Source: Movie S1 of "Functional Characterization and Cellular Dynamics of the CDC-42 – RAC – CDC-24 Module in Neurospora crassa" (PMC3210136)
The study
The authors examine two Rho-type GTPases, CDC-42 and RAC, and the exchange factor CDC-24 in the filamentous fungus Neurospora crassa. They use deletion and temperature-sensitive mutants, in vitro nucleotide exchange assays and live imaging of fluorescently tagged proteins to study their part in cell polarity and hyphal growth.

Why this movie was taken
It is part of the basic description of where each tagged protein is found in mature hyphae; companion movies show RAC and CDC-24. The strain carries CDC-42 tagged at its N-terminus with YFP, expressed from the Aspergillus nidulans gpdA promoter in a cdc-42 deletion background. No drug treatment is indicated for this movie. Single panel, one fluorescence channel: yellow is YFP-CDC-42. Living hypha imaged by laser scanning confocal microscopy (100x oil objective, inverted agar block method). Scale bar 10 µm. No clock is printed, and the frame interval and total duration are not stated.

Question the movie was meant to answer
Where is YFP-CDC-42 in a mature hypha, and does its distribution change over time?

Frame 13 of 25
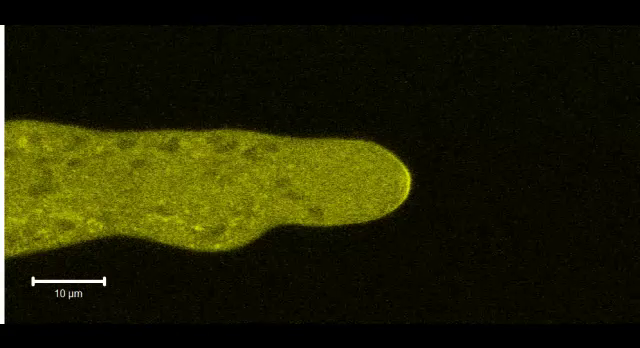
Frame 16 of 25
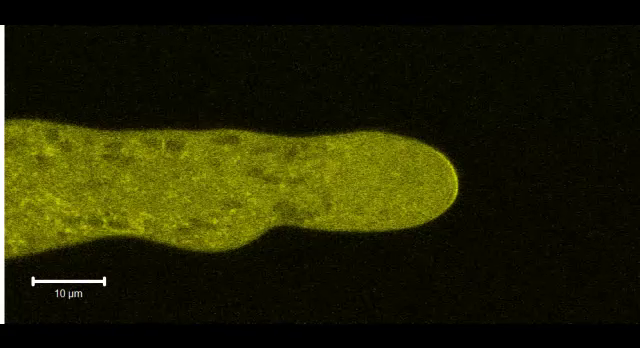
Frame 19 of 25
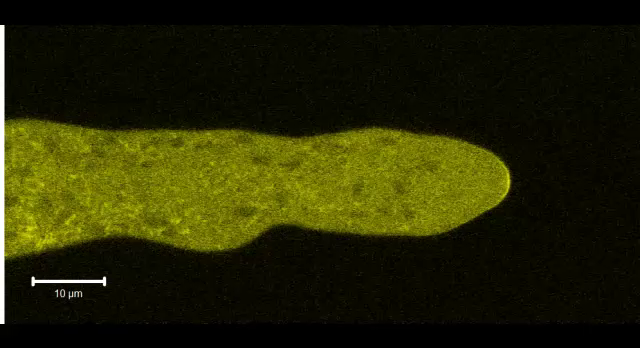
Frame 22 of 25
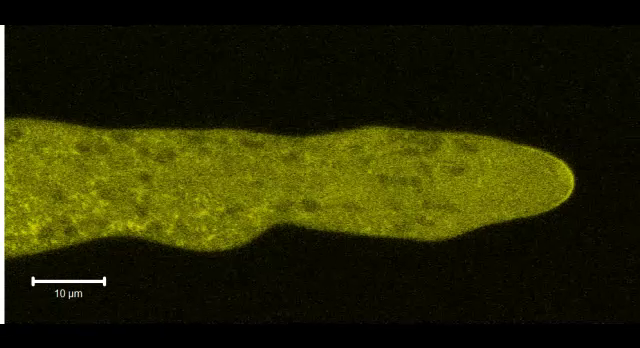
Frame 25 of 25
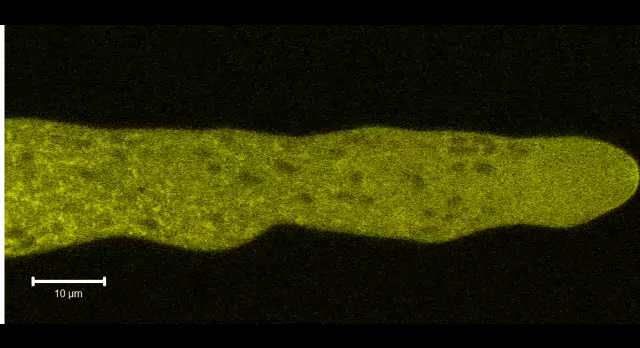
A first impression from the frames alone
The hypha alternately swells and narrows without stopping tip advance. Seen: the tube broadens by frame 16, tapers by frame 19, extends as a slim dome by frame 22 and rounds again by frame 25, while every step adds about 2 to 3 µm. Each swelling stays almost where it formed. Inference: the width of the exocytosis or wall-yielding zone varies partly independently of axial speed. One full cycle and the start of another do not establish a rhythm. Overexpression from gpdA or loss of normal CDC-42 regulation could contribute.

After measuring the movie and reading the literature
A growing fungal tip widens, narrows, widens again
In both of the two movies of this fungal strain, the growing tip turns blunter and slimmer by turns and leaves fixed bulges and necks along the tube; in one of the two, the tip is clearly widest when it advances least per frame.

No test of cause was possible here: there is no untagged control, no Spitzenkörper or calcium marker, no volume imaging, and no clock for this movie. What follows is shape, seen in two movies of one strain.

A Neurospora hypha keeps the shape its tip lays down, so a change in the dome is recorded as bulges and necks. Five micrometres behind the apex the tube narrows to 8.8 µm at frame 7, widens to 11.3 at frame 16, slims to 9.0 at frame 22 and begins to round again at frame 25, where the tip meets the image border. The outline has necks of 11.8 µm on either side of a bulge of 15.2 µm. Places stop widening once the tip is 12–17 µm ahead. Edges stay sharp and no frame is repeated, so focus or splicing is a poor explanation.

The first reader's account of advance is right for the frames named: steps into frames 13–25 are 1.9–3.2 µm. Earlier, steps into frames 3, 4 and 5 are only 0.7, 0.4 and 0.4 µm with a blunt dome.

Both YFP-CDC-42 movies show the behaviour; in S4 one bulge becomes a branch. Width and step are strongly opposed in S4 (r=-0.87, eight steps) but only weakly in the main movie (about -0.4), where the step into frame 9 is short with a slim dome. So the idea that width varies partly independently of advance survives in one movie and is opposed by the other. Surface supply may be somewhat steadier than step length, yet the gain over all of the main movie is small and wide domes in S4 add less area and volume. YFP-RAC in S2 is steady, but its 19 µm of growth is shorter than one neck spacing; GFP-CDC-24 in S6 is lumpy. Overexpression, agar contact and chance cannot be separated.

In the passages and Figures 1, 2, 7 and 10 that I examined, the source paper neither measures nor discusses width. The nearest opened result is the coronin mutant of the same fungus, whose alternating polarized and isotropic growth leaves undulating hyphae. What is left is a milder, measured case in a tagged, complemented strain. A delayed link between cap brightness and width is a lead from one movie, found afterwards and not repeated in S4. Timed imaging of wild type and native-promoter strains with a Spitzenkörper marker would decide.

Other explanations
1) Tilt through focus, about 5%. Against: sharp edges, asymmetric bulges, fixed shapes. Volume imaging was not available. 2) Uneven agar or recovery from handling, about 30% as a contributor (contributors do not exclude each other). For: S1 starts with a near stall and then speeds up; the inverted agar block may press on the hypha; the S2 hypha is smoother. Against: recurs over several bulges in S4. Untested. 3) Effect of gpdA-driven or tagged CDC-42, about 35% as a contributor. For: 2 of 2 beaded movies are YFP-CDC-42; cdc-42 mutants have swollen tips. Against: S6 is also lumpy; the paper says the construct complements growth. Untested. 4) Lateral wandering or aborted branch initiation, about 30% as a contributor. For: bulges lie more on one side, and 1 bulge in S4 becomes a branch. Against: the second S1 swelling is on both flanks and the dome radius itself changes. 5) A yielding zone whose width is independent of axial step, about 20%: allowed by S1, opposed by S4.

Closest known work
Nearest: PMC3365027 (opened), N. crassa coronin deletion. Same: time-lapse shows alternating polarized and isotropic growth leaving an undulated hypha, linked to loss and return of the Spitzenkörper. Left as new: only that a milder form occurs in 2 of 2 movies of a tagged, complemented CDC-42 strain, with dome width measured. PMC8092280 (opened, passages): hyphae in narrow channels, N. crassa often losing polarity and swelling afterwards; it cites Takeshita 2017 on calcium pulses and stepwise growth in A. nidulans (not opened). PMC6092427 (opened, one Methods passage and the abstract opening): lily pollen tube pulses with a robust wavelength; another organism. PMC3798282 (abstract opening only): fission yeast model of Cdc42 cap and cell shape. PMC12704382 (abstract opening only): Botrytis vesicle-cluster roundness and elongation. PMC3265482 (keyword passages): polarisome in N. crassa; nothing on width cycles there.

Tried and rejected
Tilt or defocus: edge width does not follow dome width. Constant advance over the whole movie: rejected, three very small steps near the start. Fixed rhythm: three necks, spaced about 23 and 32 µm, so no period claimed. Zero-lag link of cap and width in S1: detrended r=0.05 (frames 6–24) and about 0.01 with the first rim measure; undetrended -0.32 over frames 1–24 and -0.47 over 10–24. Constant volume supply: not supported, see the best explanation. The automatic outline failed in the first two frames of S6, and S6 loses focus near frame 11, so S6 was judged by eye. S4 steps after frame 9 were dropped because the tip leaves the field.

